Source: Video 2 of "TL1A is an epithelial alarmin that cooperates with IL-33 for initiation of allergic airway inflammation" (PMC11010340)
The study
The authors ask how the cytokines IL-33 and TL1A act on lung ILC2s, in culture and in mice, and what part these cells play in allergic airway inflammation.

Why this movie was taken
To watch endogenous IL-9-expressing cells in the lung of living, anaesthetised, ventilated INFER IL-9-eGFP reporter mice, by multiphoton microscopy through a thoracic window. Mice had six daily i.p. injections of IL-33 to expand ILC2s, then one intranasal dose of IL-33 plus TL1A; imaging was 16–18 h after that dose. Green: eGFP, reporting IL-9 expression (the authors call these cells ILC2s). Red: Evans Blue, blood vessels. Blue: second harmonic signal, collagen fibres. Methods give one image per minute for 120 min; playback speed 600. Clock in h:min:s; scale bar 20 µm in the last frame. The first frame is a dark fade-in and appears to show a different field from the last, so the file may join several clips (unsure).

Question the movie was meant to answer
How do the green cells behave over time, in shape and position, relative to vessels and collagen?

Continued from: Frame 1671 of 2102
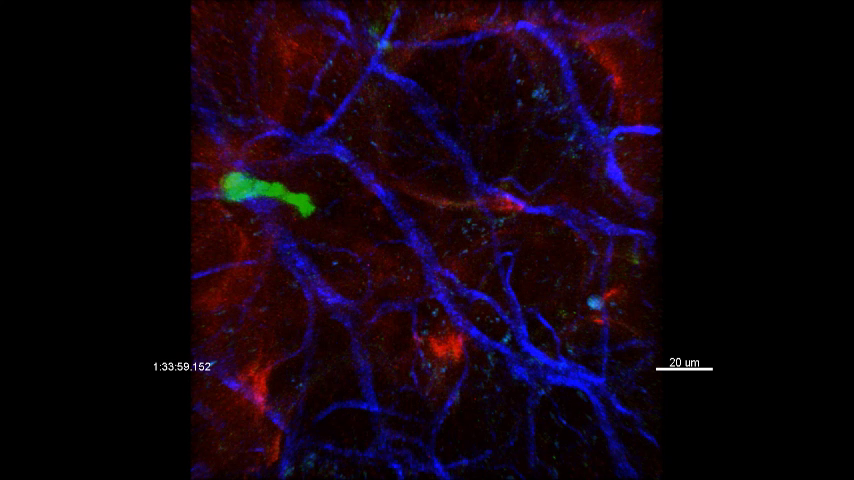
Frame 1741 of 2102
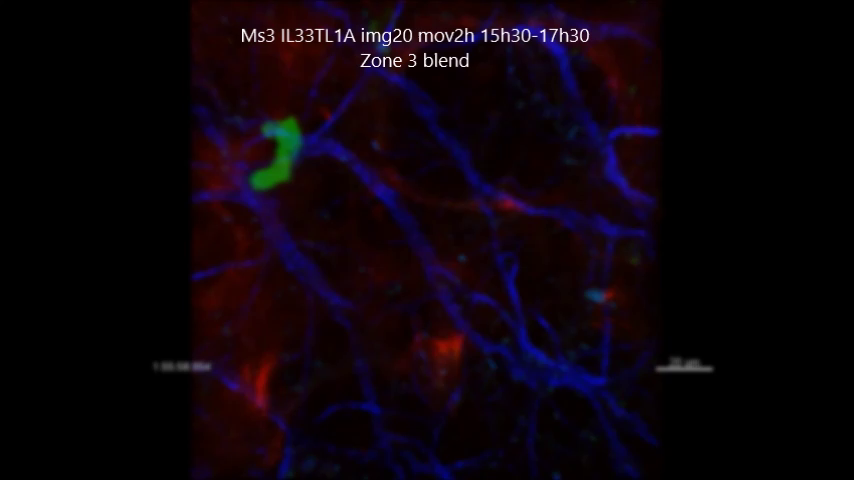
The IL-9-expressing cell gives up its probe into the gap and climbs across its fibre crook. Between 1:34 and 1:40 the arm thins to a neck with a small bulb while the body raises a lobe toward the collagen arch. By 1:42 the arm, about 15 µm long, is gone, and by 1:44 the cell is a compact, lobed body. Retraction within two minutes suggests actomyosin contraction, with the new lobe probably becoming the front; no bright fragment is left in the gap, so the bulb was probably pulled in, not pinched off.

The body then moves about 12–14 µm in eight minutes, tapering off the junction at 1:48 and lying across the arch by 1:52 with collagen signal showing through it. By about 1:56 it has reopened into a hook, one end still overlapping the arch and the other back near the lower bundle. It may be holding both fibres, though projection cannot prove contact. After two hours it is still at the crook, which fits local patrol. The thick bundles keep their layout, and the dimming is the clip's fade.

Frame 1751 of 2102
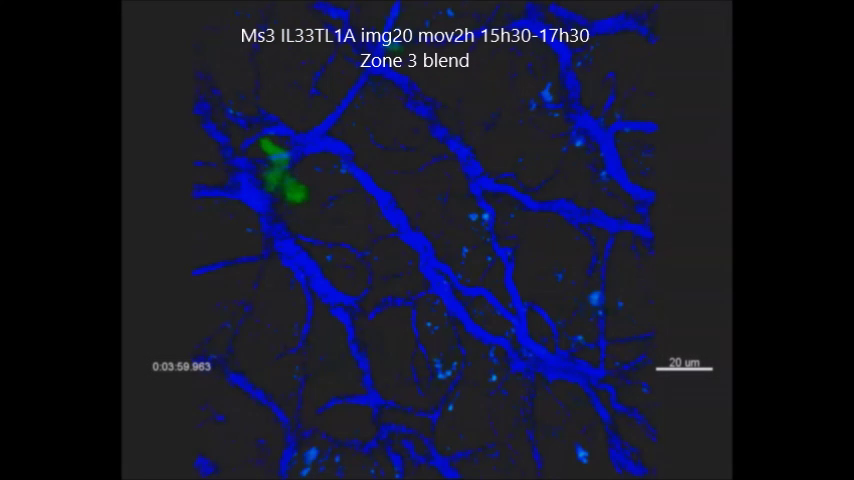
The IL-9-expressing cell has not moved back to its starting point. The clock is near 4 minutes again, so this replays Zone 3 without Evans Blue, and the missing vessel signal is not vessel loss. Just before the cut, the hooked cell seems to pull in its upper arm and gather into a wedge based near the lower bundle, though the fade makes its outline uncertain.

The replay clarifies what the cell could grip at the start. Its narrow end lies just below the collagen arch, with collagen signal crossing the body there, while its rounded lobe hangs in a gap where even fine strands are scarce. That fits anchoring at one end and probing at the other, although the strand could pass above or below.

Thin collagen loops probably outline alveolar walls. Many specks, even away from fibres, carry signal in both the reporter and collagen channels, which supports autofluorescent granules or debris over IL-9 expression.

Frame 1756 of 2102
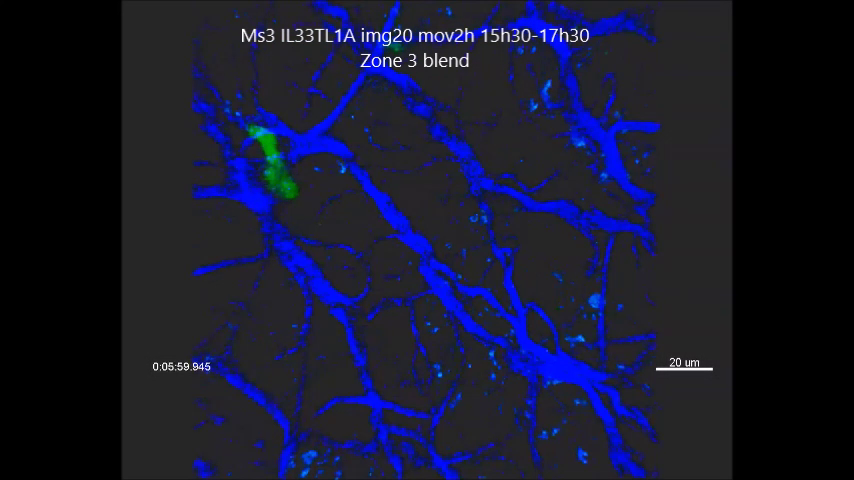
The IL-9-expressing cell starts moving toward the collagen arch early in the recording. This Zone 3 replay shows the first step in the interval from about 4 to 6 minutes. The narrow end advances about 6 µm and now overlaps the arch, while the opposite lobe draws back roughly 4 µm from the gap. Front and rear shift the same way while the cell stays near 30 µm long. That fits actin-driven protrusion at one end with contraction at the other, rather than simple stretching. I suggested that the narrow end was the anchor and the lobe the probe; here the narrow end is the leading one, so any grip there was brief. Collagen signal crosses the cell at the arch and below it, but depth order is unresolved.

The thick bundles keep their layout. Clustered specks near an alveolar loop thin out while the 5 µm round body stays, so granules may be moving or leaving focus; the crisper fine strands are not evidence of new collagen.

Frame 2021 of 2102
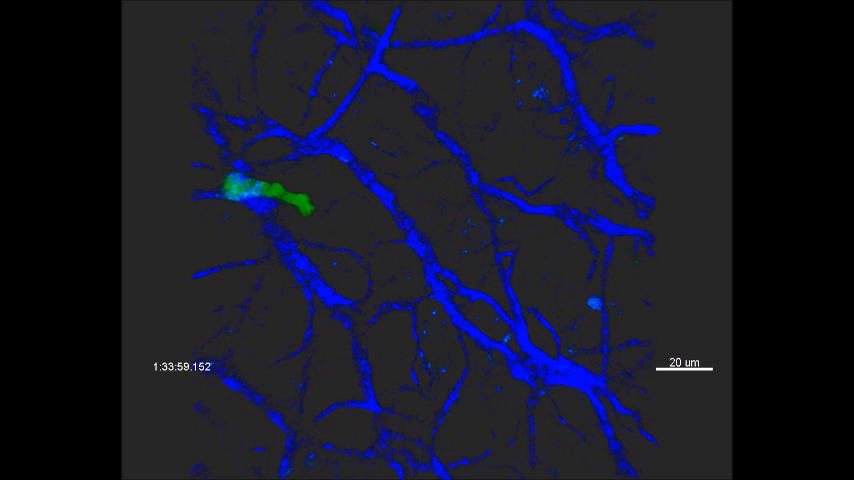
The IL-9-expressing cell shuttles around one crook, using two collagen footholds and the open gap between them. This replay shows the early advance carrying its body onto the arch by 0:20, leaving a thin tail in the gap. It then reverses, and the whole body follows the tail about 20 µm, so that at 0:26 it is compact in the gap with little or no thick fibre beneath it. By 0:30 one end overlaps the lower bundle, and by 0:35 it is gathered there. Over the next hour it swings repeatedly between that bundle and the arch. At 1:19 its broad side overlaps the upper junction and two short points hang free; by 1:34 it is back on the lower bundle, with an arm of about 20 µm in open tissue.

These swings shift the body by roughly 10–20 µm, with front and rear swapping roles. The cell probably grips and releases different fibres, and it can also cross open tissue between them. That gives repeated sampling of a small volume with little net travel, though depth order, and so contact, is unresolved.

The faint reporter patch stays near the other junction, brightening and dimming without becoming a crawling cell. The thick bundles keep their layout.

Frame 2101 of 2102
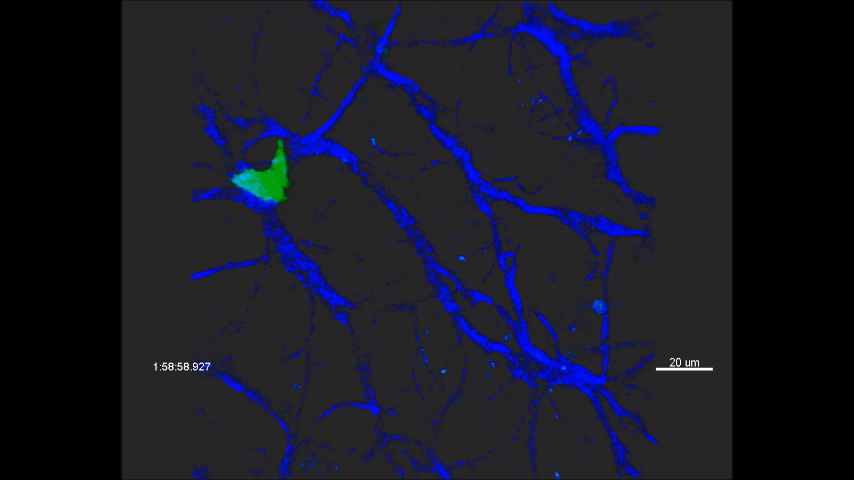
The IL-9-expressing cell makes one more round trip between its two footholds, so its small net travel comes from reversing rather than moving slowly. The arm in the gap thins to a bulbous neck and is gone by 1:43. The body then climbs to the junction by 1:47 and straddles the arch at 1:51, a lobe on each side. By 1:56 it hooks back, and by 1:59 it is a broad wedge over the lower bundle with a tapering tail pointing to the arch.

The return covers about 18 µm in eight minutes, roughly 2 µm/min, similar to the Zone 2 runs. I read the hook as possibly holding both fibres, but it now looks like a turn: the lower end became the front, and the upper arm the rear, probably withdrawn by actomyosin contraction. A local cue may favour turning back.

The patchier collagen probably reflects focal drift. Across zones, the cells combine local probing with short runs; without untreated controls, this cannot be attributed to IL-33 plus TL1A.

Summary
IL-9-expressing cells, which the authors call ILC2s, crawl through a collagen mesh in what looks like subpleural alveolar tissue. IL-33 and TL1A are known to activate ILC2s; here eGFP only marks cells already expressing IL-9. The file shows three zones, each two-hour recording replayed without Evans Blue.

In Zone 1, three cells kept changing shape yet ended about 15–25 µm from their starts by 1:34; one then moved about 20 µm in 11 minutes. A fourth, at the field edge, probably slipped past a thick bundle and left by 1:15. In Zone 2, the septal cell stretched to about 45 µm and gathered again during the first hour, then ran about 36 µm in 16 minutes to 1:20, reached the field edge and turned back from about 1:47. Its neighbour wandered about 20 µm off its bundle by 1:28, returned by 1:33, slid along the bundle, then left beside it by 1:52. In Zone 3, one cell shuttled between two collagen footholds and the gap between them in a single crook for two hours.

Fast phases reached about 2–3 µm/min, probably through actin protrusion and myosin contraction. That is close to the roughly 3 µm/min reported for ILC2s in lung explants from IL-33-stimulated mice [PMC8415880]. Thick bundles kept their layout.

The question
The movie answers this partly. It clearly shows motile, constantly reshaping cells that alternate local probing with short runs (frames 281, 351, 976, 1046, 2021, 2101). Collagen looks like an optional foothold: cells lie along it, cross it, leave it and return (frames 631, 1326, 1391, 2101). Because these are projections, overlap does not prove contact.

The relation to vessels is weaker. Cells sat in or reached toward Evans Blue-rich septa and rims (frames 281, 351, 711, 976), but no vessel-guided movement or vessel entry was resolved. The paper's still, cleared-lung movies are described as showing IL-9-producing cells around vessels after IL-33 plus TL1A and none after PBS, so they address presence and place, not motion. Its movie of transferred cells is described as showing amoeboid migration both for ILC2s activated with IL-33 alone and for those given IL-33 plus TL1A, so this mode of movement need not depend on the combination. About seven cells, no untreated motility control and eGFP alone leave the effect of IL-33 plus TL1A on movement, and ILC2 identity, unproven.

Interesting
1. The Zone 3 cell reversed repeatedly, in swings of about 10–20 µm, so it moved without getting far. A local cue, such as a stromal or antigen-presenting cell, could retain it. The shuttling is clear; the cause is a guess. Tracking in 3D with stromal and myeloid reporters, plus chemokine-receptor or integrin blockade, would test this.

2. Cells in all three zones formed a thin neck ending in a bulb, which in Zones 1 and 3 was withdrawn within about 2–3 minutes. It could be a probe or a lagging rear squeezing past an obstacle. I am confident of the shape, not its role. A nuclear label, an F-actin reporter and myosin inhibition, imaged faster, could separate these.

3. One Zone 1 cell curled around an unlabelled gap (frames 351, 696). It might be embracing another cell, or simply folding. Confidence is low, as closure to a ring was seen once. Labelling macrophages, T cells and epithelium, with depth-resolved imaging, would show whether the gap holds a partner.

